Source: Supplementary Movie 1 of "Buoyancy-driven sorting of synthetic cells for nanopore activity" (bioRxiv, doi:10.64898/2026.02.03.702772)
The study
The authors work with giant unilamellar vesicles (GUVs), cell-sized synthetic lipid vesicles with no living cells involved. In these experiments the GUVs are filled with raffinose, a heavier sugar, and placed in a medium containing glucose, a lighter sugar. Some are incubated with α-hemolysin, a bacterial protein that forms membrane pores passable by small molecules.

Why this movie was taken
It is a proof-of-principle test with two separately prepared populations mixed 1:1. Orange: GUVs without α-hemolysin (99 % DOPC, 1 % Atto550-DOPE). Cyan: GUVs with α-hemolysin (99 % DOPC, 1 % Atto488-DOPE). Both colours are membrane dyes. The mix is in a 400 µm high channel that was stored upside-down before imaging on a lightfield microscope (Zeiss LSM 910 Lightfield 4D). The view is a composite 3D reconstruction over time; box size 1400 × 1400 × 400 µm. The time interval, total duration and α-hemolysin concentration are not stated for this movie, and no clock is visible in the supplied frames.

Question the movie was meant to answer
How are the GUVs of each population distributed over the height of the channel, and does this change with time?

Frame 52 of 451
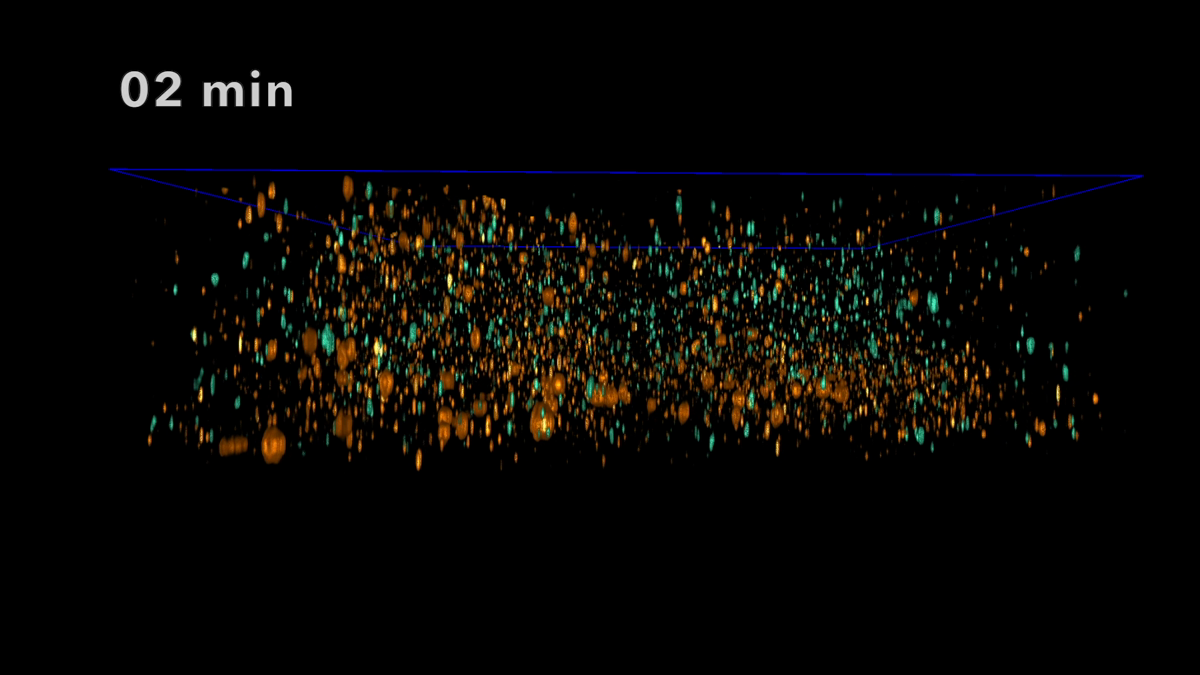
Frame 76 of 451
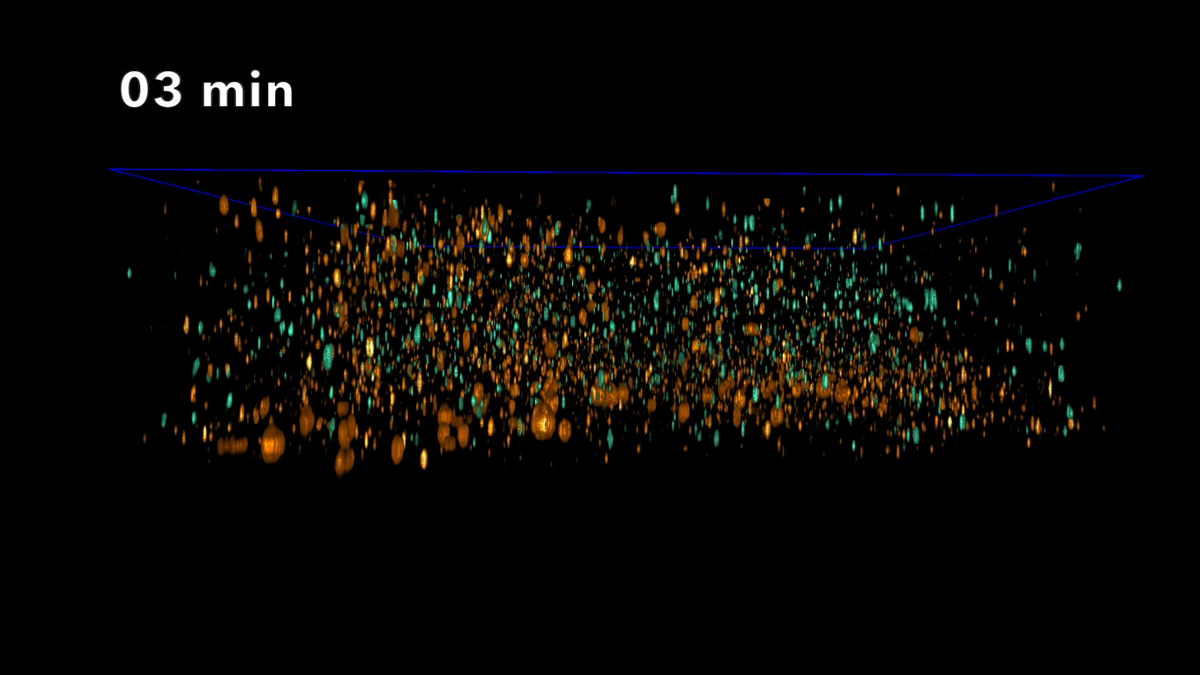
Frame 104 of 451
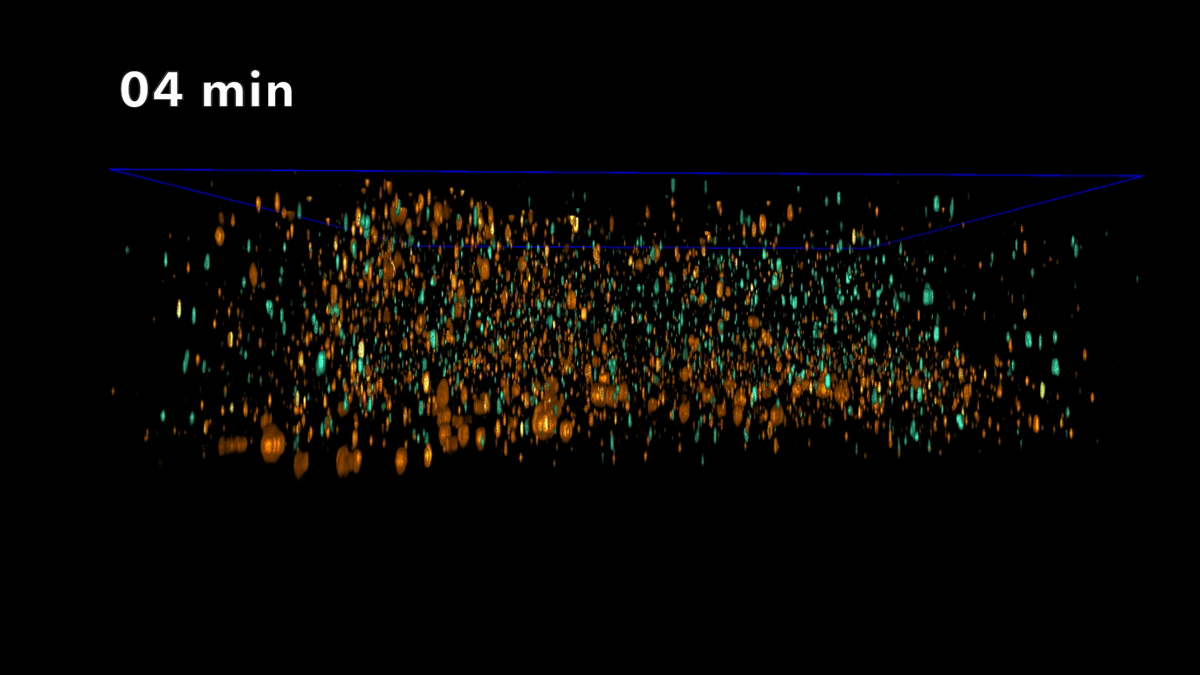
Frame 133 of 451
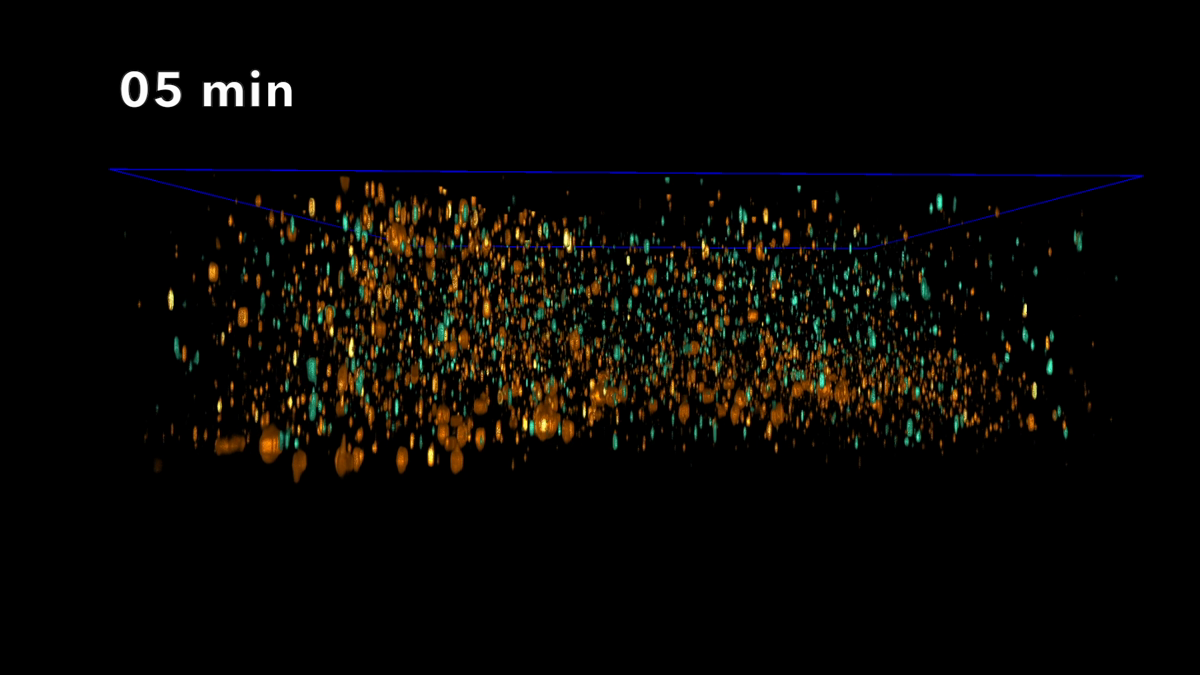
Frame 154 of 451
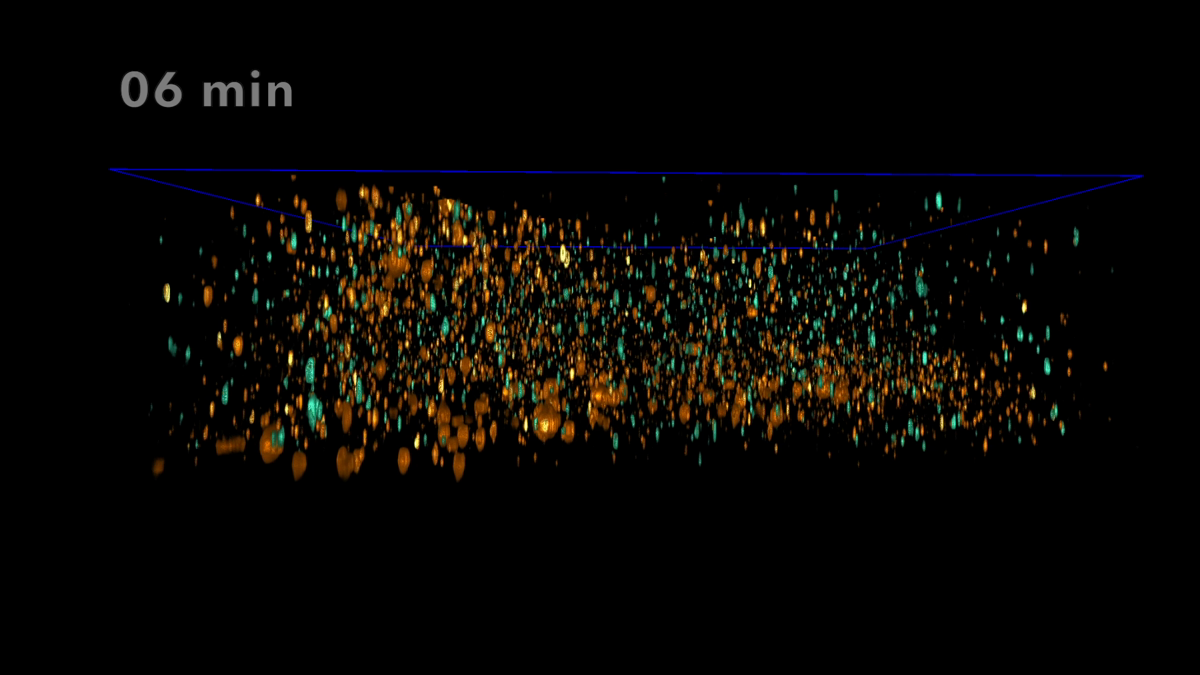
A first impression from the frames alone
A treated GUV reverses from sinking to a long, steady climb, and two climbers level off at the same apparent height. Seen: one treated GUV appears to sink until about frame 104. It then climbs almost without pause to the end, covering about two-fifths of the close-up height, at roughly a third to a half of the pixel speed of the large sealed GUV falling nearby. A treated GUV above it climbs in parallel from about frame 154 and levels off around frames 349-379. The first slows at nearly the same apparent height from about frame 398. Following it before frame 104 is less certain, because the neighbourhood is crowded. Established: sugar equilibration through pores should bring the density difference to about zero, not past it. Inference: either the climb is return flow that turns sideways under the ceiling, or these GUVs are slightly buoyant, for example through light lipid in multilamellar or nested membranes, and are stopped by the ceiling. The notes report creeping rises but not a sign change followed by a shared end level.

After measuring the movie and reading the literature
Sinking vesicles may stir flow lifting others
A pore-treated synthetic vesicle really does stop sinking and climb for about nine minutes; some heavy pore-free vesicles also climb in the same film, so fluid moving upward is the likeliest cause, but the film cannot show how fast the fluid moved at that vesicle's own position.

Sealed vesicles full of raffinose should sink in glucose; leaky ones should swap sugars, become neutral and stay where the fluid puts them. A leaky vesicle that climbs for minutes would seem to break that rule.

The climb is real. One treated GUV in the crowded half sinks about 20 px by frames 1-129 (automatic track), then rises about 95 px, at 22-36 and later 47-49 px per 100 frames. It pauses around frames 405-435 and moves up again. Its partner is secure only over frames 151-391, so the shared stopping height is not established.

What cannot be tested comes first. The view is a projection without depth, so the fluid's speed beside this vesicle is unknown. The closest substitute, comparing it with neighbours, went against flow alone: 1 of 59, 1 of 49, 5 of 56 and 1 of 33 other treated tracks nearby rose faster than 25 px per 100 frames in successive windows, while the target went at 24 to 44. Only 3 of 15 selected companions matched it, all before frame 180. Brighter treated vesicles also rise slightly more, which buoyancy or perspective could give.

Flow is still the better account. Both colours fall in an organised region on the left, while treated GUVs drift up over much of the right. Sealed GUVs rise too: 18 of 641 tracks against 81 of 1208 treated ones; of seven checked by eye, two are convincing, at 32 and 25 px per 100 frames. Sink-then-rise paths occur in 11 of 508 treated and 3 of 208 sealed long tracks, and stretches as fast as the target's best in 34 of 1208 and 8 of 641, nearly all in dimmer vesicles (not checked by eye). Neither reversal nor speed therefore needs pores or a large vesicle. Buoyancy would need a deficit of some 2-4 kg/m3, about a hundredfold more than one bilayer gives (my estimate; medium density).

The upward motion of both kinds is seen; that sinking vesicles push the fluid, helped by upside-down storage, is inferred. Heating or loading flow is untested. In the repeat, Movie S4, 36 of 101 treated tracks rise and 6 of 266 orange-only tracks do.

The preprint plots static heights (Fig. 3; Fig. S6) and models isolated settling. Particle plumes that recirculate are known (PMC7422873). What remains is a caution: heights read within fifteen minutes in a crowded channel may partly reflect flow. Neutral beads tracked in the raw volumes would decide.

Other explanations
1. True slight buoyancy of A (extra lipid in nested or multilamellar membranes): ~10%. For: points a-c above. Against: at assumed radii 5.5-11 um, Stokes needs ~2-4 kg/m3 deficit; one bilayer supplies ~0.01-0.03 (my calculation; lipid density near 1010 assumed, medium 1023), so lipid would fill ~15-30% of the volume. Inner lamellae are not visible.
2. Locally heavier fluid (raffinose/glucose layering): ~7%. No concentration data.
3. Flow plus some buoyancy: ~5%.
4. Tracking or perspective error for A after f45: ~3%. Crops are continuous, and A passes from below to well above the horizon, which depth motion cannot do. It does affect B after f391.
Within flow: heating, evaporation or loading as driver instead of falling GUVs is untested, perhaps 1 in 4.
Roof stop or turning under the roof: cannot tell; y~245 is the roof only if A is near the rear.

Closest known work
Source preprint 10.64898/2026.02.03.702772 (opened in part): same films; static heights and flotation, no circulation.
PMC7422873 (opened, passages), nearest mechanism: particles settling slower than a plume are carried by it, with 'local convective recirculation at the edge' of a descending column. Differs: centimetre-scale mineral particles. Left as new: only that mixed sealed and pore-treated GUVs show circulating paths in a 400 um channel.
PMC7673797 (opened, passages): dense-over-light overturning in gaps 0.05-1.2 mm; miscible liquids, not vesicles.
PMC7419309 (not opened, abstract): bacterial plumes, magnetically driven.
Seven searches found no paper on GUV-driven circulation; titles and abstracts only.

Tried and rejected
First tracking confused x and y; redone. Neighbour comparison as proof of flow: rejected, depth is mixed and A is faster. Orange risers checked by crop: 7, with 5 not used: 16847 (near front roof, approach can mimic climbing), 29692 (crowded), 10458 (link hops off a resting GUV), 10799 and 15557 (unclear). Orange companions overlapping cyan signal: not evidence. B after f391: rejected. S4 default linking gave implausible speeds; redone. Weak size dependence as evidence against buoyancy: withdrawn, since its sign fits buoyancy as well as perspective. 'Dimmer neighbours climb as fast' narrowed to 3 of 15, before f180.

